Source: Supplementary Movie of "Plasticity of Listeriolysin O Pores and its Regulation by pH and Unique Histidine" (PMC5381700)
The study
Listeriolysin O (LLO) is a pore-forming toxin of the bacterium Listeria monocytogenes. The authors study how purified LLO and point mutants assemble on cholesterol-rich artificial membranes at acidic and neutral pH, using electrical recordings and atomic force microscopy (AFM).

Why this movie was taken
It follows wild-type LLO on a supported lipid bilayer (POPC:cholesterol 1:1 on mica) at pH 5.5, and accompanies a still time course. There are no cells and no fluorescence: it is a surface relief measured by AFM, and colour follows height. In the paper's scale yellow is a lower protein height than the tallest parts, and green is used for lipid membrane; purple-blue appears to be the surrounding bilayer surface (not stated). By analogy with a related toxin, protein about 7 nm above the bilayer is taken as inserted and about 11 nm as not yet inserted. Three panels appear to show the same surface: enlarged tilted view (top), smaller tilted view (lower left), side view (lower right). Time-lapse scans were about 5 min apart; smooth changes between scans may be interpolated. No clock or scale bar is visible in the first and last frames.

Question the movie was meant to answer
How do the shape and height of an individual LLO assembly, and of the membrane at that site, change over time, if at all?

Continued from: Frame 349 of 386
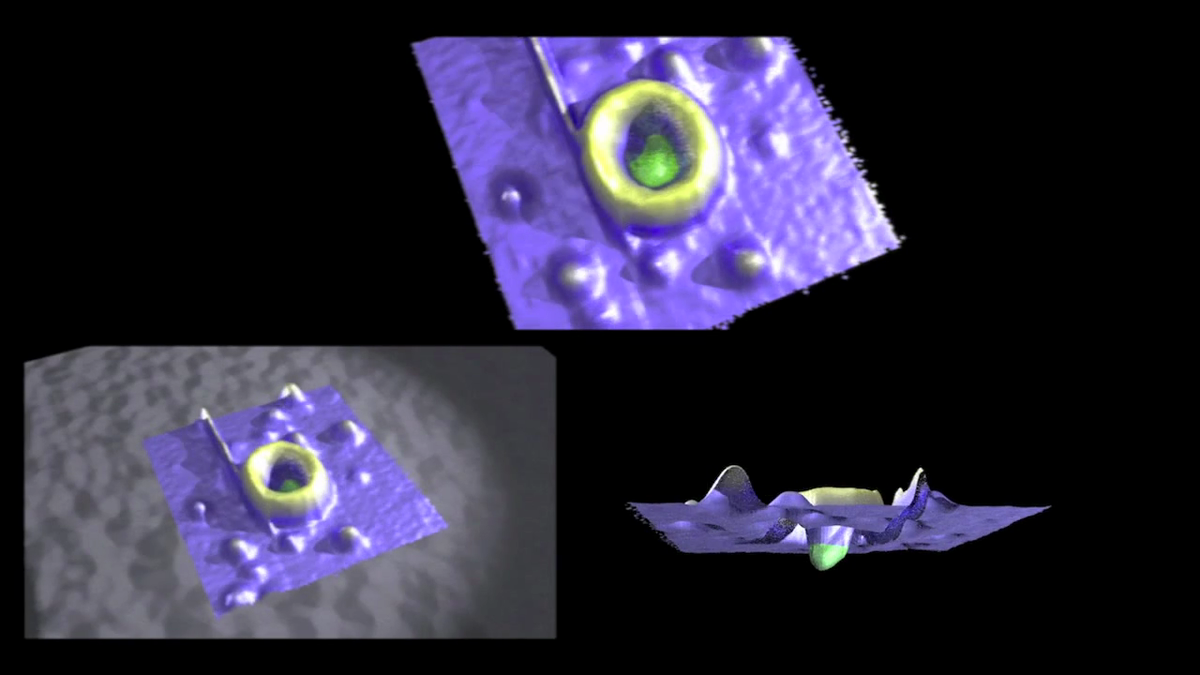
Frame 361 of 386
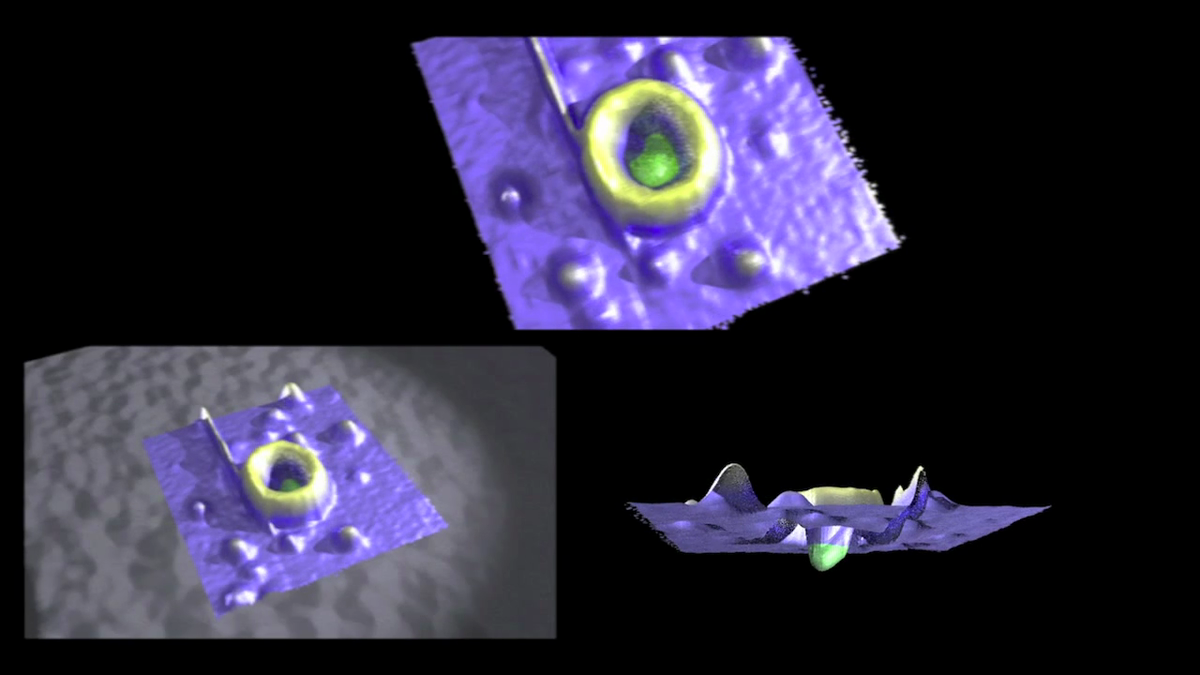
The LLO ring does not visibly change: its wall stays closed and level at the lower height, and the deep funnel beneath it keeps its shape. The deposits around the ring and the straight ridge at its outer edge are equally still. This is probably one completed scan being held, so the deeper pit and slimmer wall in my last note were most likely measured, not a passing blend.

The stillness fits inserted subunits locked in place by their hairpins, but it adds no independent evidence for that, because a held scan would freeze mobile protein just as well. It also cannot show whether the small mound near the ring is lasting toxin, or whether the funnel's floor is bare support or depressed lipid. The next scan has to test these.

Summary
Listeriolysin O binds cholesterol-rich membrane, assembles into arcs or rings, then sinks as hairpins cross the lipid. The frames have no clock. Fifteen surfaces are held in turn, about 25 frames apart; at one scan per 5 min they span roughly 70 min, and the frames between them are blends.

The assembly starts as a tall, uneven cluster (frame 1) and spreads into a mound with two tall centres (frame 95, roughly 20 min). By frame 149 (roughly 30 min), low protein surrounds a hollow while a tall crest remains. From about frame 195 the hollow deepens and partly refills. Tall protein rises and falls between scans and is most extensive around frame 230 (roughly 45 min). It is all gone one scan later (after frame 245, roughly 50 min), as the footprint shrinks by about half to a closed, even ring. One scan interrupts it around frame 300, probably through poor tip tracking. At frame 361 (roughly 70 min) the ring is level around a deep funnel.

A mobile or growing oligomer that consolidates, then inserts, is the simplest reading. Insertion itself is inferred from height.

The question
The movie answers this partly. It shows clearly that the shape changes: an irregular cluster (frames 1 and 95) becomes a lopsided ring (149), then an even one (269, 361). Height does not decline steadily: tall protein fluctuates, disappears within one scan interval, and does not lastingly return to the wall. The membrane inside the ring becomes a deep hollow that lasts over the final five scans, though its measured depth varies.

That sequence fits a prepore inserting and opening a pore. Other work on LLO measured about 11.1 nm before insertion and 7.3 nm after, with prepores waiting up to minutes and inserting within seconds (PMC4841516), too fast for scans 5 min apart. No nanometre scale here confirms those heights. The shrinking footprint means that protein loss or better tip tracking may add to the apparent sinking, and the hollow's floor could be depressed lipid. One assembly without a control cannot show that this is typical or depends on pH.

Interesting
1. The hollow appears while tall protein remains (frame 149), and tall protein lasts about 45 min, far longer than the prepores seen in that LLO study, which used a different lipid mixture. Insertion there appeared cooperative, and arcs of the related toxin suilysin also perforate membrane (PMC4381977). So a partly inserted arc might share the site with separate upright or stacked protein. Confidence is low to moderate. High-speed AFM with calibrated heights, alongside a disulfide-locked mutant unable to insert, could test it.

2. The final hollow is a rounded funnel with its base in the height band the paper uses for lipid (frame 361). Its floor looks off-centre, at least partly because of the oblique view. It is no deeper than at frame 283 and was shallower between. Lipid might remain inside, bent downward, or the tip's shape might round off an open pore. I am unsure. Force-dependent imaging with sharper tips, or conductance recorded with AFM on a pore-spanning membrane, could separate these.

3. Separate mounds surround the finished ring (frames 269 to 361). One looks taller than the wall in side view, but its height coding barely reaches protein level, so that is probably perspective. They may be uninserted toxin, aggregates or ejected lipid, which AFM has shown around inserting suilysin (PMC4381977). I am moderately sure they are real deposits, since several keep their places over scans, but not what they are. Labelled LLO with correlated fluorescence and AFM, plus a toxin-free bilayer, would test this.

